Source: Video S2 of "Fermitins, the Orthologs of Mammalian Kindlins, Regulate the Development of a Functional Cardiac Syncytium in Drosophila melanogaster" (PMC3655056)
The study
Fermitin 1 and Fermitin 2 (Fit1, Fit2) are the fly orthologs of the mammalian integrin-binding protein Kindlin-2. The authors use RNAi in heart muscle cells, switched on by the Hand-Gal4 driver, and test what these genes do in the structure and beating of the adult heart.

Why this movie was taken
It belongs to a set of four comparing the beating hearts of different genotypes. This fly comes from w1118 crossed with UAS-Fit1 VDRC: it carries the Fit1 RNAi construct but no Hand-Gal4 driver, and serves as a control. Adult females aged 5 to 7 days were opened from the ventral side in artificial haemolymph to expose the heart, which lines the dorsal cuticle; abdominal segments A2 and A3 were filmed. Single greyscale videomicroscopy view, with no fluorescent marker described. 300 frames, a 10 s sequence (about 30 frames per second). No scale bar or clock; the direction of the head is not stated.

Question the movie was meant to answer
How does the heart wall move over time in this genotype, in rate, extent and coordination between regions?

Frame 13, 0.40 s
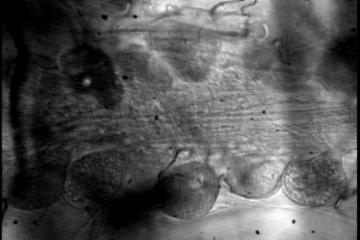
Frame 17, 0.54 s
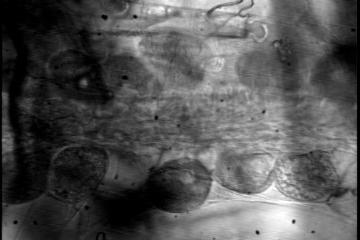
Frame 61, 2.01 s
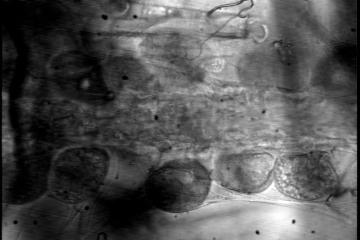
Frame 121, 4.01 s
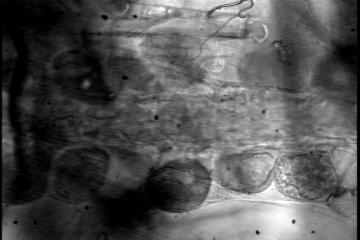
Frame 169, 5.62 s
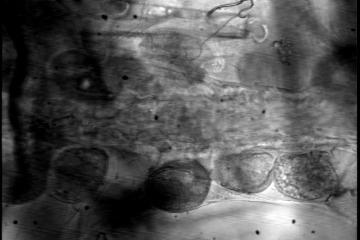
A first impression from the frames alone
In systole the row slides toward the end that activates last, and the slide grows along the tube, so the heart's flank stretches axially as it narrows. Seen: between diastole (0.40 s) and systole (2.01 s) the nephrocyte at the later end moves along the axis about twice as far as the one at the leading end, and cells between them move intermediate amounts. The pattern repeats at 5.62 and 8.26 s. Inference: if the first region to contract simply pulled its neighbours, tissue should move toward the leading end, but it moves the other way. Systolic lengthening of the tube, a haemolymph bolus loading the downstream wall, or a pull from muscle outside the field could explain it. Cardiac work usually reports diameter only, so this axial strain would be missed. The markers are nephrocytes, not the wall itself.

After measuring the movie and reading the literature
Fly heart slides lengthwise with every beat
Each time this opened fly heart squeezes, the cells along both sides slide lengthwise, unevenly, toward the end that contracts last; three other control hearts also slide, but without that same stretching pattern and, in one, against the wave.

Three tests would settle the reader's claim and none can be run on these movies: labelled wall nuclei at peak contraction, a known head direction, and a wave reversal within one animal.

What is seen is a slide. Over 19 beats, 4 of 4 trackable lower nephrocytes move left, by 7.2, 8.7, 8.9 and 17.8 pixels from right to left, with scatter of 1 pixel or less. Optical specks are still and the nearby trachea moves under 0.6 pixel. The opposite flank also moves left, about 4-5 pixels on the right and 9-10 near x=65-85, though irregularly between. A tilted heart axis would send the flanks opposite ways, so there is a true axial component.

Contraction starts on the right and reaches the left about 30 ms later, in 18 of 18 beats, although the rightmost cell itself rises slightly after its neighbour. So in this fly tissue moves toward the later end, and farther there. The middle of the claim fails: three adjacent cells move almost as a block (1.3% of their separation), the increase lies mostly in one gap (about 9%), and farther left the slide is smaller again. This is a local step on a bulk slide, not smooth growth.

The wall could be followed only in late relaxation, where it is still displaced left, more so on the left. The left also relaxes later, so that gradient may be timing alone; wall stretch is not shown.

Three other control movies all contain leftward sliding, but in only 12 of 19 features; the others scarcely move or are unreliable. The gradient is clearly repeated in 0 of 3, and in S9 and one flank of S5 it grows the other way. In S9 the wave runs left to right by two measures yet tissue moves left, toward the leading end. S1 and S5 do not decide. Independence from the wave therefore rests on one movie, in a different animal with its own dissection.

My reading, inferred, is bulk translation with uneven tethering (about 50%). Systolic lengthening remains possible (about 20%); a downstream bolus fits this fly but not S9. Tethering and muscle pull are untested. The paper measures rate, diameter and synchrony, and a word search found no axial measurement. The closest paper opened, PMC5362267, tracks transverse wall position in the passages returned. A tethered beating tube that shifts in bulk is unsurprising, so interest is modest.

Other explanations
1) Tube lengthens as it narrows: about 20%. For: larger slide on the later side on both flanks here. Against: concentrated in one gap, not continued to the left edge, different pattern in 3 of 3 other movies.
2) Haemolymph bolus loads the downstream wall: about 7%. Predicts slide along the wave; fits this movie, S9 goes against it (1 movie).
3) Pull by ventral longitudinal muscle or muscle outside the field: about 13%. Fits a constant direction; untestable without head direction or a cut.
4) Nephrocyte-only displacement: about 7% for the whole slide, but plausible for the extra movement of the x~100 cell, which changes outline between phases. The wall's leftward residual goes against it for the whole slide.
5) Artefact of drift, axis tilt or focus: about 3% for the slide. Fixed references still, both flanks same sign, repeated in 19 beats. Focus change does prevent wall tracking at peak systole.

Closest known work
Nearest opened: PMC5362267 (passages) measures wall displacement and velocity in intact adult fly hearts from kymographs of two opposing walls. Same: organ and per-beat wall motion. Different: transverse only in the passages returned. Left as new: a per-beat axial slide of both flanks measured in an exposed heart, and its unevenness. PMC10822924 (passages): alary muscles, ventral longitudinal muscle, helical heart fibres and passive deformability of alary muscles in larvae; gives tethering anatomy, not a per-beat slide. PMC5936059 (abstract only): cardiac matrix gives flexible heart positioning. PMC2944847 (abstract only): contraction waves alternate direction in mosquito. Seven searches found no paper measuring axial strain of the adult fly heart; titles and abstracts only, so weak evidence of absence.

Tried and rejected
Interior tracking of the leftmost cell failed (correlation 0.46, locked to fixed background). The N1/N2 junction template was inconsistent (correlation about 0.45, contradictory dy). The "speck" template on the wall jumped, and the upper bright spot (-2.9 px) is mostly static; neither is used. PIV inside the wall at peak systole was unreliable because another focal plane appears. R320 in S9 was unreliable (IQR -5 to +12). Wave direction in S1 left undecided because two measures disagree. Rigid equal sliding of all cells is rejected for this movie; smooth growth along the row is not supported.

